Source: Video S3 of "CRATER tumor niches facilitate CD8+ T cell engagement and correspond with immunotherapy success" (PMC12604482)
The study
The authors grow endogenous melanomas in transgenic zebrafish and film immune cells in the intact tumour by long-term confocal imaging of live, anaesthetised, intubated fish, with and without immune-stimulating treatment.

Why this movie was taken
If the identification is right, it shows a tumour after intratumoral injections of CpG ODN, an immune stimulant (the related experiments used four daily injections). Red, labelled mitfa: melanoma cells (mitfa-driven mCherry). Green, labelled CD8α: cd8a:EGFP cells, mainly CD8+ T cells but also some larger dendritic-shaped myeloid cells. Cyan, labelled mpeg: myeloid cells. Dashed outlines and arrows in the early frame mark "CRATERs", the authors' name for pockets at the tumour surface that lack melanoma signal and are lined by melanoma cells. Single panel; 3D stacks were taken about every 6-8 min. The printed clock (read as h:min:s) runs from 2:23:39 to 9:18:41. Scale bar 30 µm.

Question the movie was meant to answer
How do CD8α+ cells behave relative to melanoma cells and the marked pockets over several hours?

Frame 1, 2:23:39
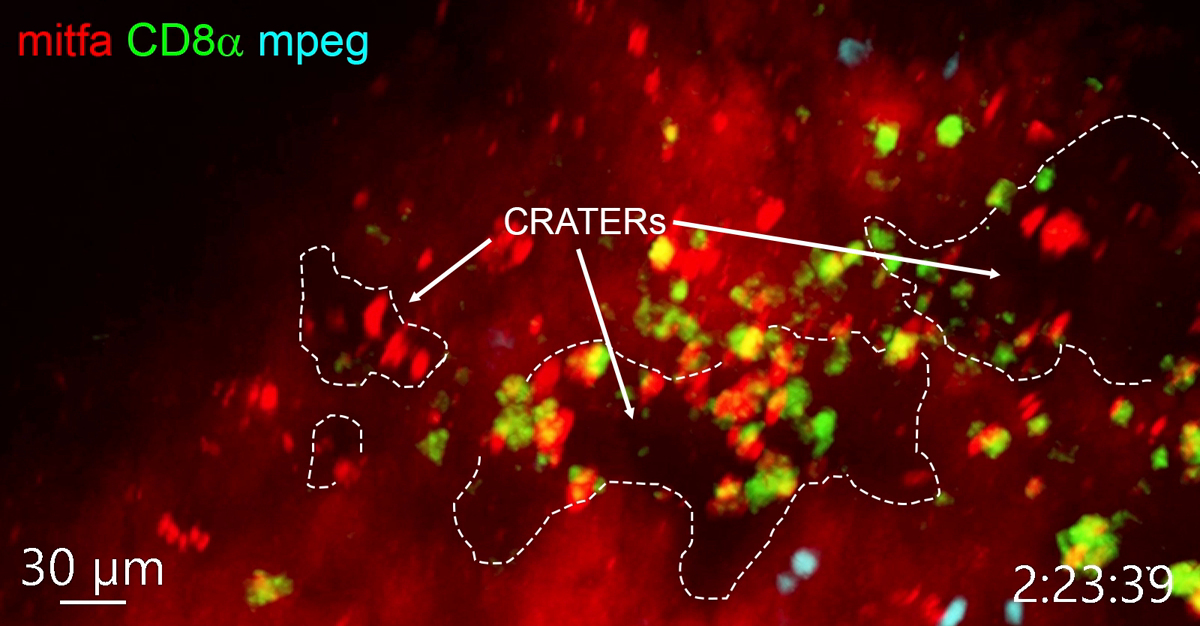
This melanoma grows in the fish's own tissue as a mass of mitfa+ tumour cells, interrupted by CRATERs, surface pockets lined by melanoma cells. CD8+ T cells normally patrol by crawling, pause where their receptor recognises peptide–MHC on a target, and kill through contact by delivering perforin and granzymes. Myeloid cells take up debris and can present antigen. CpG ODN mimics microbial DNA; fish sense it through TLR9 and TLR21 [PMC6375897], and in other systems the resulting cytokines help recruit and arm T cells. The movie asks whether CD8α+ cells settle in these pockets and engage tumour cells there.

The tumour is already infiltrated, but not every pocket is. CD8α signal is about three times denser inside the large central pocket than in the tumour outside the outlines. The neighbouring large pocket holds no more than the tumour around it, and the small pockets at the sparse margin hold almost none, although weaker mitfa signal suggests that margin lies deeper. Many CD8α+ cells form lumpy clusters about 20–35 µm across, larger than single lymphocytes, pressed against compact, bright mitfa+ cells. Where the two signals coincide, the cells may be in tight contact, stacked in depth, or carrying engulfed tumour material; one frame cannot separate these, nor show killing. Some larger CD8α+ bodies could be myeloid. The few mpeg+ cells lie mostly outside the outlined pockets, so they do not account for the clusters.

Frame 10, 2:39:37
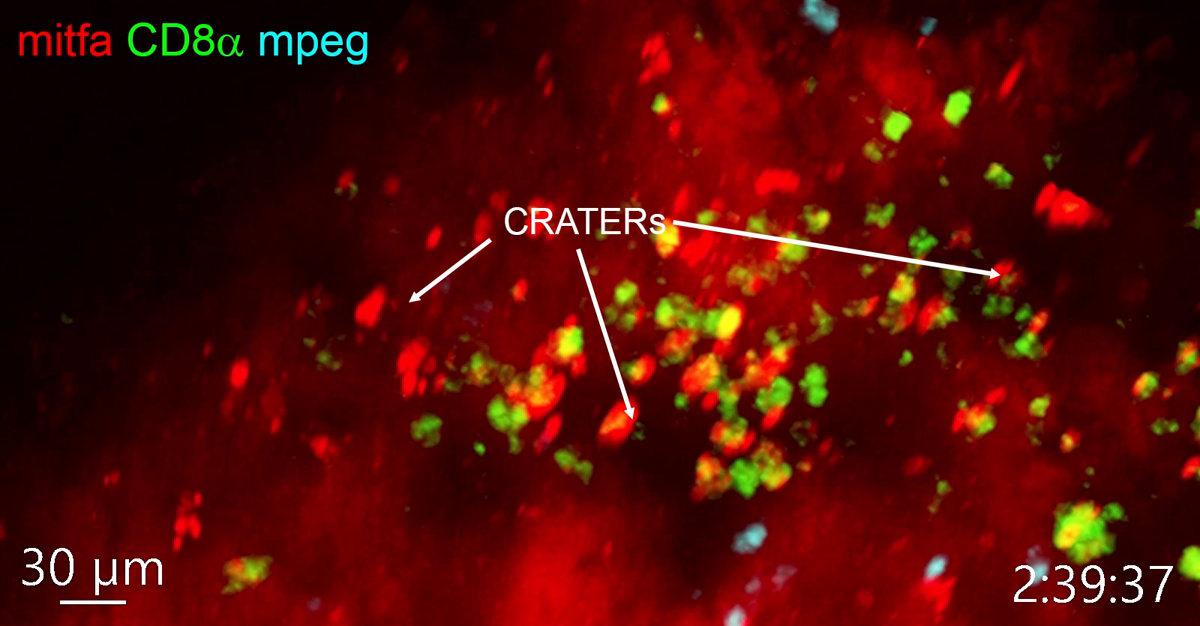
CD8α+ cells stay gathered in and around the central CRATER while exchanging partners, so this is a moving population held in one place. Along the pocket's far side, a three-part cluster of CD8α+ and mitfa+ cells keeps its position for all 16 minutes although its members shift shape and arrangement. This fits T cells crawling over targets, or holding contact after recognising antigen, but does not show which. Two brighter CD8α+ cells outside the pockets shift only about 10 µm.

At the near margin, CD8α+ cells flanking a compact mitfa+ body separate from it, and that body then advances roughly 30 µm into the pocket beyond tissue drift, about 2 µm/min. Because it still carries some CD8α signal, it could be a tumour cell crawling or being displaced, or a phagocyte loaded with tumour material. One mpeg+ cell also crawls about 25 µm to the pocket's edge, so myeloid cells patrol here too. I see no clear tumour-cell death.

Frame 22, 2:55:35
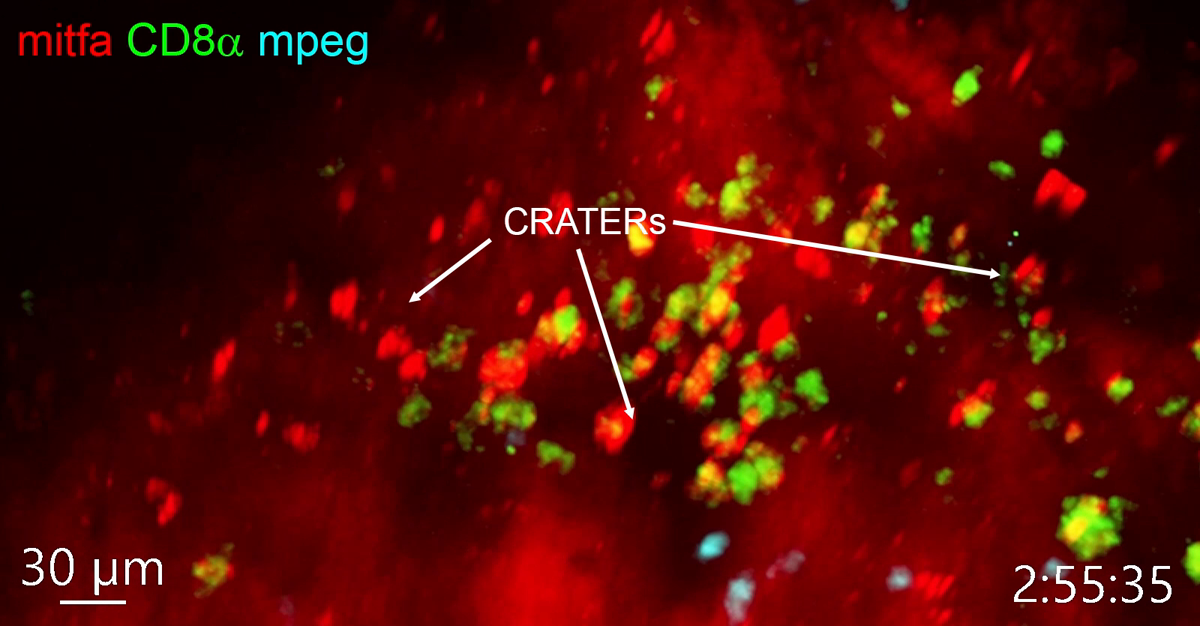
The CD8α+ population splits further into cells that stay and cells that move. The three-part cluster in the central CRATER has now held its place for about 32 minutes, with a rounded CD8α+ cell wedged between two mixed-signal bodies. Such persistence suggests stable adhesion, perhaps antigen-driven arrest, but calcium or granule reporters would be needed to show it. Elsewhere in the infiltrate, CD8α+ cells regroup into a new cluster, and beyond the pocket's upper rim one lies around a small mitfa+ body, either wrapping a tumour cell or fragment or having engulfed it.

The compact mitfa+ body that had advanced into the pocket stalls and rounds up. Rounding alone does not mean death, and I see no blebbing or break-up. One of the two bright CD8α+ cells outside the pockets shrinks in view, probably by leaving the imaged depth, while the other drifts on by about 10 µm. Mitfa+ cells toward the sparse margin slide outward together, which looks like tissue movement rather than migration.

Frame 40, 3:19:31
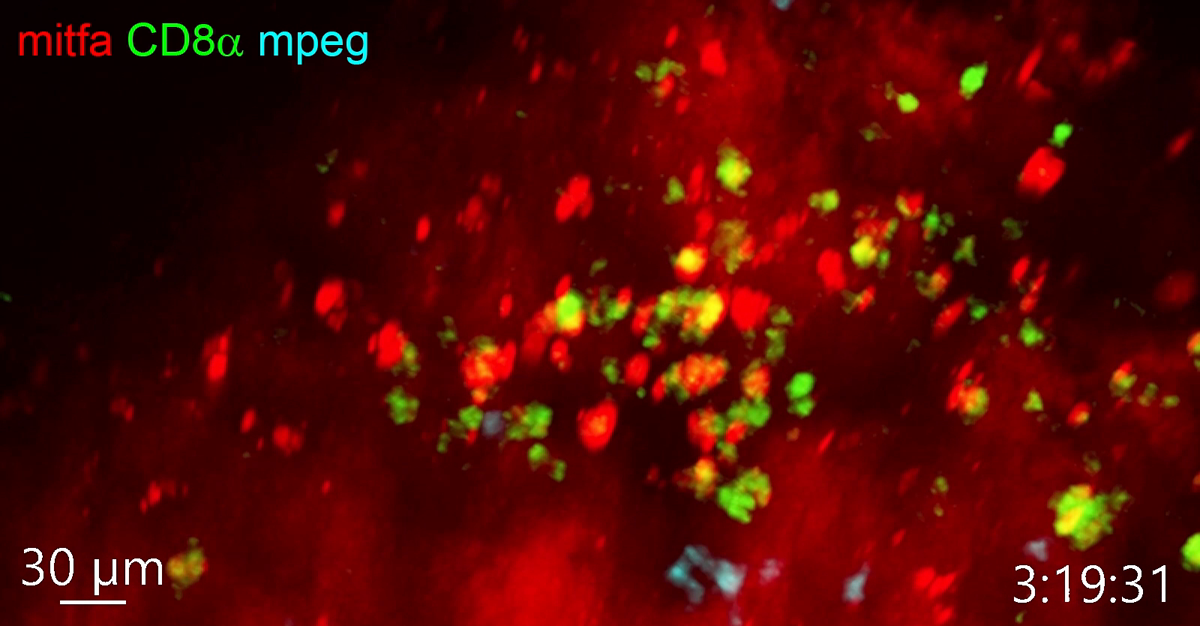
CD8α+ cells keep exchanging partners inside the infiltrate, and what looked like stable adhesion partly loosens. In the three-part cluster of the central CRATER, one mixed-signal body separates by 3:11 from the rounded CD8α+ cell, which stays grouped with the other. Contact there lasted about 40 minutes but was not permanent. Nearby, an elongated CD8α/mitfa body turns while staying in place, consistent with cells crawling over one another.

Beyond the pocket's upper rim, a CD8α signal framed by a mitfa+ rim, about 20 µm across, travels as one unit for about 20 µm toward the infiltrate, a little under 1 µm/min, while the surrounding tissue shifts slightly the opposite way. It keeps this core-and-rim form throughout, which argues against chance stacking and favours firm attachment, engulfed material, or one cell giving signal in both channels.

The compact mitfa+ body at the pocket lengthens, then broadens and stays intact, so its earlier rounding was not the start of death. Around the pocket's narrow tail, mpeg+ cells alternate between compact and branched shapes, probably probing their surroundings.

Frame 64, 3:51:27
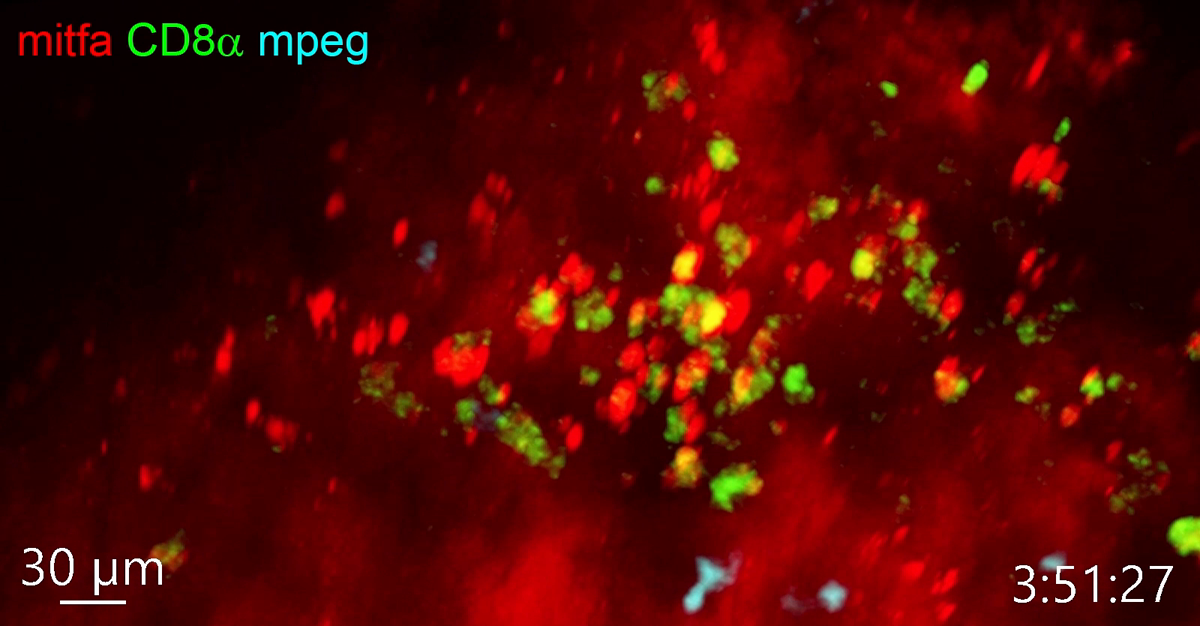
The CD8α+ infiltrate is still remodelling. At the open end of the central CRATER, separate CD8α+ groups draw together into an elongated cluster about 40 µm long beside an mpeg+ cell that hardly leaves its place. This could allow antigen presentation or exchange of survival signals, but contact alone proves neither. Elsewhere in the infiltrate, a CD8α+ cluster with a bright mixed-signal body keeps its mitfa+ neighbour for all 32 minutes, so stable and changing contacts coexist.

Some mitfa+ bodies are mobile too. The compact one at the pocket moves again, about 15 µm toward the infiltrate and still intact. Another appears to travel about 35 µm to a CD8α+ cluster, perhaps as a crawling or loosely attached tumour cell, or as cargo in an unlabelled phagocyte.

On the side away from the sparse margin, a CD8α/mitfa body about 30 µm across persists until 3:43, then is gone within 8 minutes. Ragged CD8α+ pieces lie nearby, while an mpeg+ cell and another large CD8α+ body beside it stay in view. It may have dispersed, broken up or left the imaged depth on its own. A rounded mitfa+ cell touching CD8α+ signal now looks split, but similar streaks elsewhere suggest motion during scanning, so I would not call it killing.

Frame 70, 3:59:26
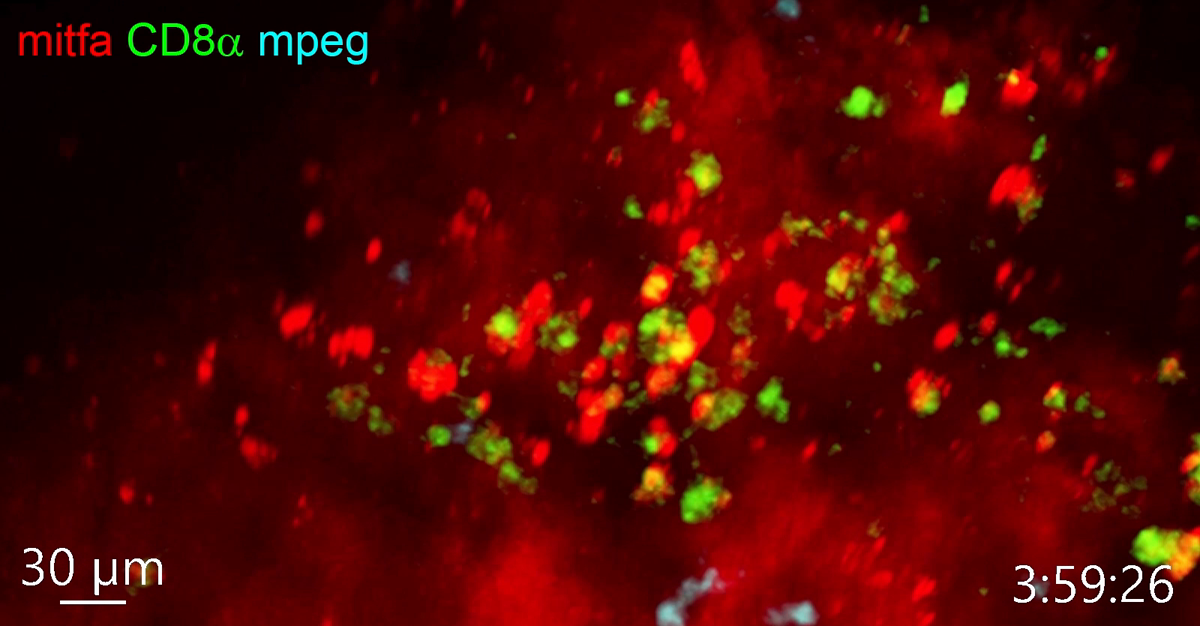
The CD8α+ infiltrate keeps most of its partners while the whole field shifts about 15 µm. mitfa+, CD8α+ and mpeg+ cells all move together, so this is movement of the tissue or fish rather than migration. Relative to that shift, the largest central cluster holds together: a CD8α+ body rounds up around mixed signal and stays against a bright mitfa+ cell, as expected for lasting adhesion or uptake.

Beside the mpeg+ cell, the elongated CD8α+ cluster is already loosening into a larger mass and a narrower trailing part, while the mpeg+ cell remains wedged between CD8α+ neighbours. Nearby, a small mixed-signal body comes to lie against an elongated mitfa+ cell.

Outside the pockets, a small CD8α+ profile becomes large and two-lobed, probably by rising into the imaged depth or gaining a neighbour. The tumour cell that looked split is whole again, supporting the motion explanation over killing.

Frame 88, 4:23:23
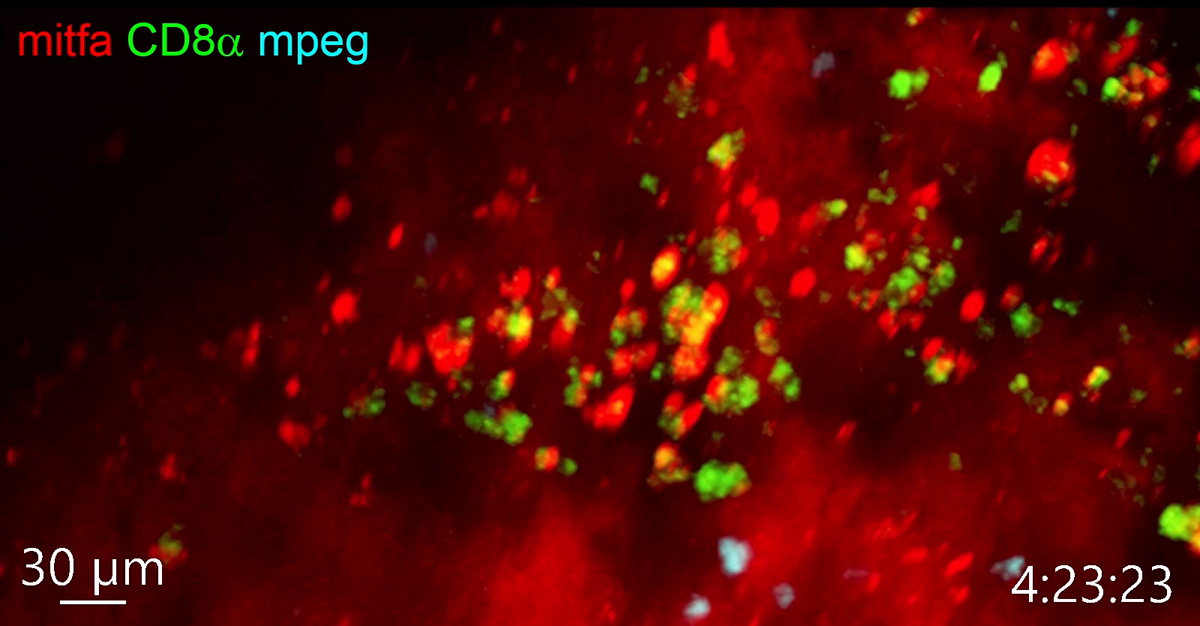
The CD8α+ infiltrate keeps holding some tumour contacts and exchanging others while the tissue drifts another 10–20 µm, stretching slightly. In the largest central cluster, mixed signal spreads along the elongated mitfa+ cell over all 24 minutes. CD8α+ cells may be flattening over its surface, which would enlarge the area for receptor engagement, though stacking in depth or uptake could look the same.

Beside the mpeg+ cell, the elongated CD8α+ cluster divides. The larger mass closes around the mpeg+ cell, while the trailing CD8α+ part breaks away and presses against a small mitfa+ body; by 4:23 one CD8α+ piece overlaps that body and another sits apart. This suggests probing of successive partners rather than permanent arrest.

Outside the central infiltrate, a large mitfa+ cell loses most of its adjoining CD8α+ signal yet remains intact and rounded, so contact did not visibly destroy it. Below the pocket, a branched mpeg+ cell becomes compact between 4:15 and 4:23.

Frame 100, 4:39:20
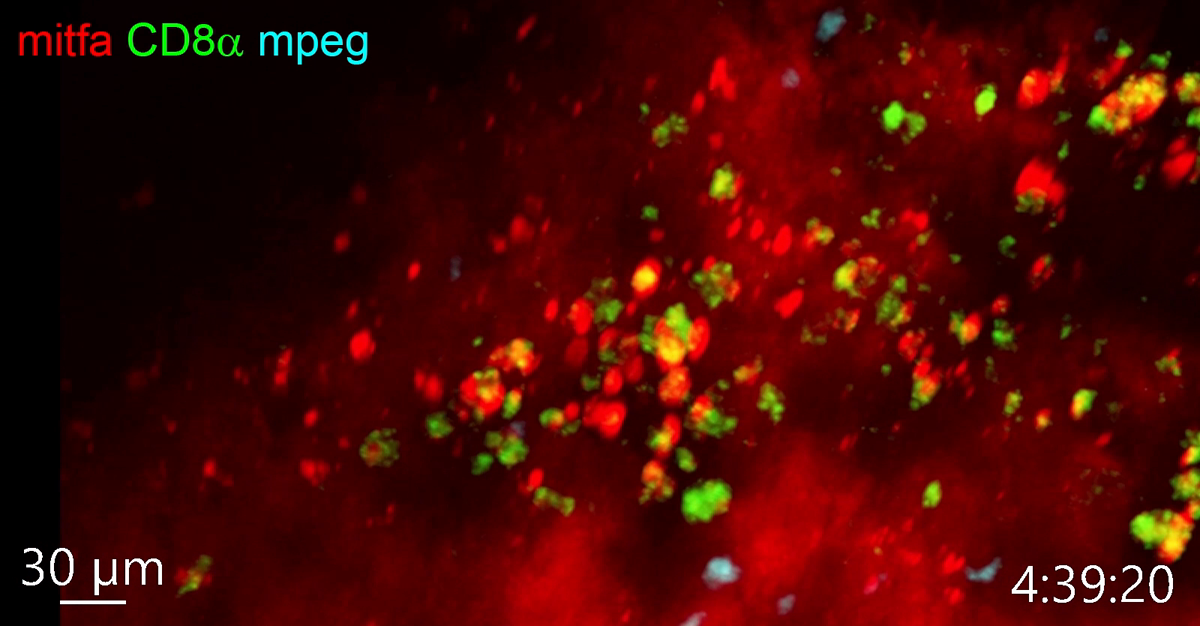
CD8α+ cells keep changing targets: some let go of tumour cells while others engage new ones. Along the lower rim of the central CRATER, the CD8α+ pieces that pressed on a small mitfa+ body still touch it at 4:31, then lie beside it by 4:39 as a two-lobed strip. The body remains visible, so about 24 minutes of contact brought no obvious destruction. On the sparse-margin side of the infiltrate, CD8α signal advances from the edge of a large mitfa+ cell across its face, probably by crawling over it, though stacking is possible.

In the largest cluster, the mixed signal draws back into a rounded body between CD8α signal and the mitfa+ cell, so the earlier spreading was not steady flattening. The CD8α+ group around the mpeg+ cell loosens again, leaving that cell at its edge.

Beyond the neighbouring pocket, another mixed cluster enlarges to about 35 µm. CD8α+ and mitfa+ neighbours brighten there at the same time, along with the diffuse mitfa signal, so that corner is probably rising into the imaged depth rather than recruiting cells. Margin and infiltrate shift toward each other by about 15 µm, which looks like tissue deformation.

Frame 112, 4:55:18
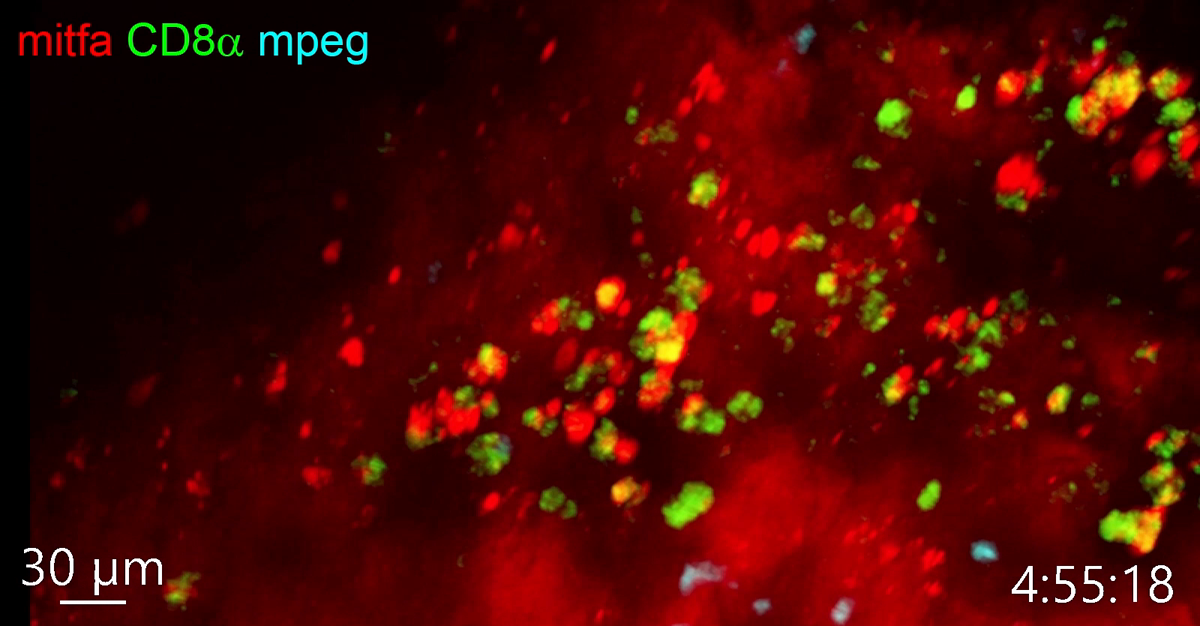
CD8α+ cells release one tumour cell while regrouping around others. Along the lower rim of the central CRATER, the two-lobed CD8α+ strip and the small mitfa+ body part: their spacing widens from about 12 to 25 µm, mostly by 4:47. Relative to the tissue both move, the mitfa+ body about 14 µm and the strip about 9 µm the other way, so the tumour cell does at least as much of the leaving. The strip splits into a rounded body and a smaller piece, and the mitfa+ body stays intact, so this looks like disengagement without a visible kill.

On the sparse-margin side, CD8α signal leaves the large mitfa+ cell's face for its upper edge, so that advance was reversible and the tumour cell is still intact. The CD8α+ group beside the mpeg+ cell closes into a rounded mass about 20 µm across, overlapping it again, as repeated adhesion to a myeloid cell would do.

The largest cluster keeps its mixed body against the elongated mitfa+ cell, so its long contact persists. Outside the pockets, the two-lobed CD8α+ profile becomes single and rounded. The tissue drifts about 10 µm.

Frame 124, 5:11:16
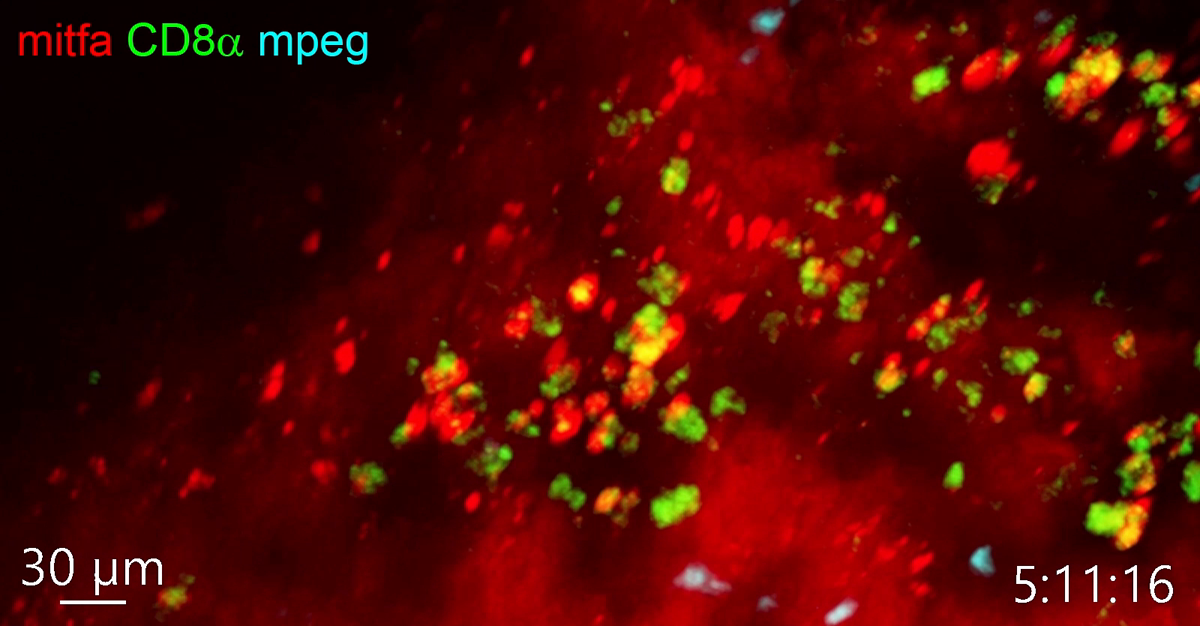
CD8α+ cells are both searching and holding on, and two of them now meet each other. Outside the pockets, the two bright CD8α+ cells, until now more than 30 µm apart, come into contact by 5:03, joined by a narrow bridge, and form one compact profile by 5:11. The larger cell appears to crawl to the smaller one, covering about 20 µm in 8 minutes, and overlaps it, although one could have left the imaged depth. The bridge suggests an extended protrusion or trailing end rather than fusion.

Along the neighbouring pocket's lower rim, one CD8α+ mass moves about 25 µm away from a row of mitfa+ cells while another stays pressed against them. The strip that released its small mitfa+ target continues away and nears a mixed-signal body, supporting sequential probing.

On the sparse-margin side, a mixed body closes onto the large mitfa+ cells, while the CD8α+ mass at the mpeg+ cell loosens again. The largest cluster persists, and I see no convincing tumour-cell death.

